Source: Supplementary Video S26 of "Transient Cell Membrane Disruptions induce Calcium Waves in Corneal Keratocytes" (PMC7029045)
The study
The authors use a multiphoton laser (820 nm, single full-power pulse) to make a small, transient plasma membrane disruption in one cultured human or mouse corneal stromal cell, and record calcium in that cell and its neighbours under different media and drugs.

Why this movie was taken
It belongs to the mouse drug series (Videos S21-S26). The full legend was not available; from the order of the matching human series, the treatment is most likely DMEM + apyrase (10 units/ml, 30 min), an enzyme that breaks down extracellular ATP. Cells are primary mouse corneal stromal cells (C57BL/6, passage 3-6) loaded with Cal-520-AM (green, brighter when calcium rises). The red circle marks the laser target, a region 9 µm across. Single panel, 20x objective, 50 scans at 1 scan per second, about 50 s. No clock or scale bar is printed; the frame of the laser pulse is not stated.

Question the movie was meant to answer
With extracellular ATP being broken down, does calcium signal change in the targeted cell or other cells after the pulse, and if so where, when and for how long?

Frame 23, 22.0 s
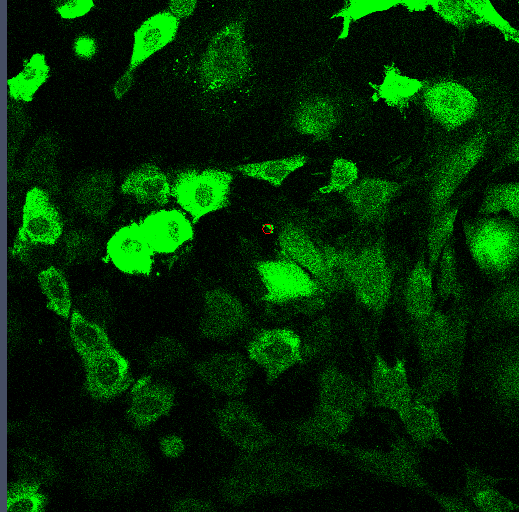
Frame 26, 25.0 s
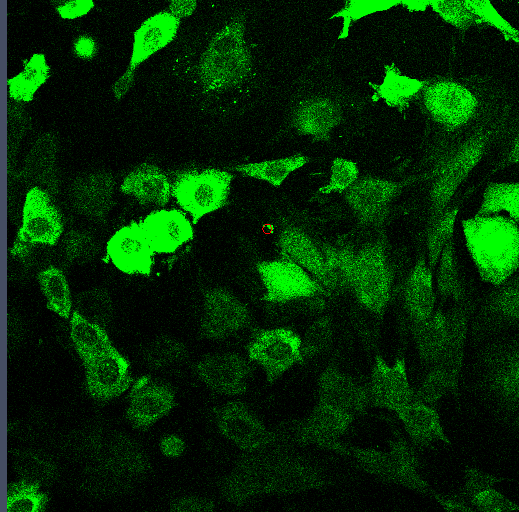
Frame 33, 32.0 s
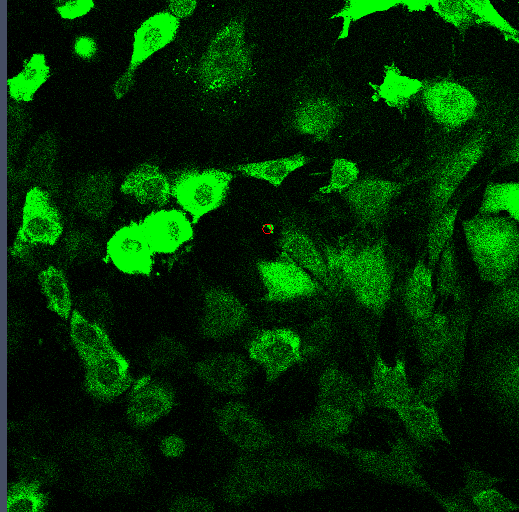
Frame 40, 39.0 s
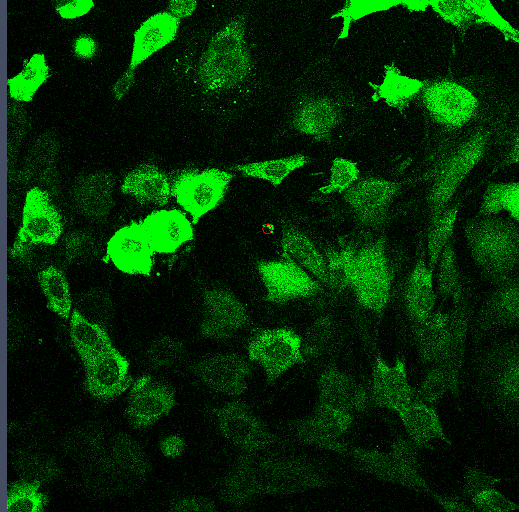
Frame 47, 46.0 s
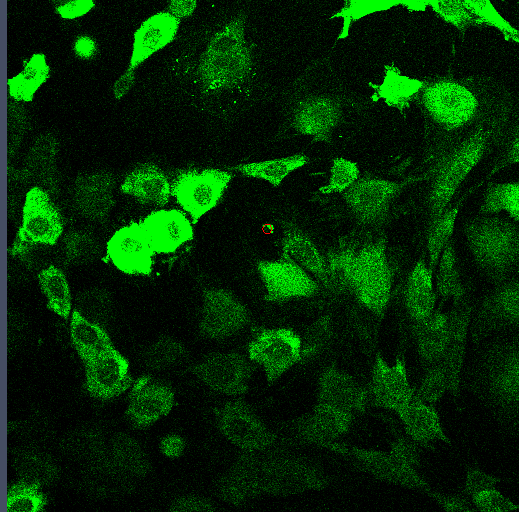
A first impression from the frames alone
An isolated distant cell ramps and then fires about 20 s after the wound, followed about 2 s later by its abutting neighbour, while the elongated cells in between stay flat. Seen: the distant cell brightens slightly from about 18 s, surges by 22 s, saturates by 25 s and is largely dim by 39 s. Its neighbour rises about 2 s after it. The elongated cells toward the wound show no matching rise. Knowledge: a slow ramp before a steep rise is typical of IP3-driven store release. Inference: the focus skips intermediate cells, so a visible cell-to-cell wave is unlikely. A diffusible wound signal acting on a sensitive cell would fit, as would spontaneous firing. My earlier notes put an isolated responder in Video S21 at about 120 µm and 9-11 s. The later onset at the greater distance here has the direction and rough size expected for diffusion, but two cells in two movies are only a hint. If apyrase is really present, an ATP signal acting this far away would be surprising and might point to a signal apyrase does not destroy.

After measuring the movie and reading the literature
Two far-off cells flash late, cause unknown
About 20 seconds after one cell was wounded, a cell roughly 180 micrometres away flashed with calcium and its touching neighbour followed about 2.6 seconds later while the elongated cells in between stayed flat; this was seen in one of six movies, so the link to the wound is untested.

What cannot be tested comes first: with one pre-pulse frame and no unwounded control, nothing here shows that the wound caused this flash. It is one event, two touching cells, in one of six movies; beyond 150 pixels, 2 of 56 segments respond in this movie and 0 of 280 in the other five.

The first reader's description itself holds. After the pulse, between the first two frames, the pair beside the target saturates at once. Far to the right, 175-200 µm away, a spread cell stays on its slowly drifting baseline until 17 s, lifts slightly at 18-20 s, passes half-maximum at 21.7 s, saturates, and is back to half by 31 s. The cell touching it across a dark cleft passes half-maximum at 24.3 s and decays more slowly. The brightening fills two cell outlines and starts in the thick centre of the first, so it is a cellular calcium transient.

All four elongated-cell regions towards the wound stay flat: a rise of 4-6% would have been detected, and the same test recovers the neighbour. The gap is not wholly silent, though. A triangular cell nearer the pair rises weakly at 3-14 s. Another nearby cell brightens slowly, its half-rise moving outward from 21 to 27 s, so that front was still crossing it when the distant cell fired. A dim cell below the distant one rises 23%, perhaps from glare.

Three causes remain. Spontaneous firing passed to a neighbour suits a single rare event. A diffusing wound signal suits the timing: about 9 µm/s, as in the ATP-carried distal wave of astrocytes. But that wave is strongly cut by apyrase, this movie has apyrase, and two isolated cells in S21 at almost equal distance differ by several seconds, so the proposed onset-distance trend is not supported. Against the spontaneous reading, isolated responders do occur in S21 and weak far rises appear in S22 and S20. A hidden relay or a wave from outside the field also remains, because both cells are cut by the frame edge. I put spontaneous firing only narrowly ahead.

The paper already contains the kind of event. Its Fig. 8a apyrase still shows these bright cells, Fig. 1b shows untargeted cells waiting 15-20 s, and its Discussion says responders did not always have an obvious connection to the source or to each other, citing the astrocyte scheme. What is left is this pair's order and timing. Several minutes of recording before the pulse, in a wider field, would settle most of it.

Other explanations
1. Diffusible wound signal on a sensitive cell, about 37%. Tests needed: receptor block, flow, residual ATP; none possible here. FOR: about 180 µm in about 20 s is 9 µm/s, like the 9.3 µm/s ATP-carried distal astrocyte wave of about 200 µm radius; r²/4t is about 400 µm²/s, plausible for a small molecule (inference); isolated responders in S21. AGAINST: only 2 of 56 far segments respond; the movie is DMEM + apyrase, and apyrase cut the distal astrocyte zone to 18%; two S21 cells at 129 and 133 px differ by several seconds in half-rise (8-11 and 12-15 s bins), so onset does not follow distance cleanly.
2. Hidden relay through thin or out-of-plane processes, or a wave from outside the frame, about 20%. FOR: both cells are cut by the edge; Cx43 is present; a weak early rise in the triangular cell. AGAINST: elongated cells flat to about 5%; the slow near cell lags the distant one; no sweep from the edge is evident.
3. Artefact (focus, splice, scatter), under 1%: unique frames, rise confined to cell outlines, 18-24 s after the pulse.

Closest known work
PMC7029045 (source, opened): the nearest. It shows these cells in Fig. 8a, late onsets in Fig. 1b, and states that responders may lack a visible connection. Left as new: only this pair's measured order and timing and the flat cells between.
PMC5640625 (opened in passages; cited by the source for this point): near gap-junction zone and distal zone (about 201 µm, 9.3 µm/s) by ATP diffusion; discontinuous patterns cited. Same: late distal response of similar range and speed. Differs: astrocytes, mechanical stimulus, strongly apyrase-sensitive.
PMC11023258 (opened in passages): same group, corneal epithelium; apyrase did not reduce waves, and some cells oscillated. Differs: epithelium.
PMC3629559 (not opened; abstract opening only): Drosophila wound flash travelling via gap junctions.

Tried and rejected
Relay through the elongated cells: 4 of 4 ROIs within 3.1 SE, limit 4-6%, with the neighbour recovered as positive control; a nearer triangular cell did rise early and weakly, so only the last stretch is silent. Repeated frames or a global flash: none. A wave from the frame edge: central start, but the cell is cropped, so not excluded. Onset-distance law: not supported by two S21 cells at equal distance. Similar events beyond 150 px elsewhere: 0 of 280 segments and only fragments by pixel map. S22 and S25 separate patches were then viewed: they lie within about 110 px of the target, most close to other responders, so I do not count them as isolated. A folder I did not request (other26) was processed by the same script; its identity is unverified and it is excluded. S24 was not opened.

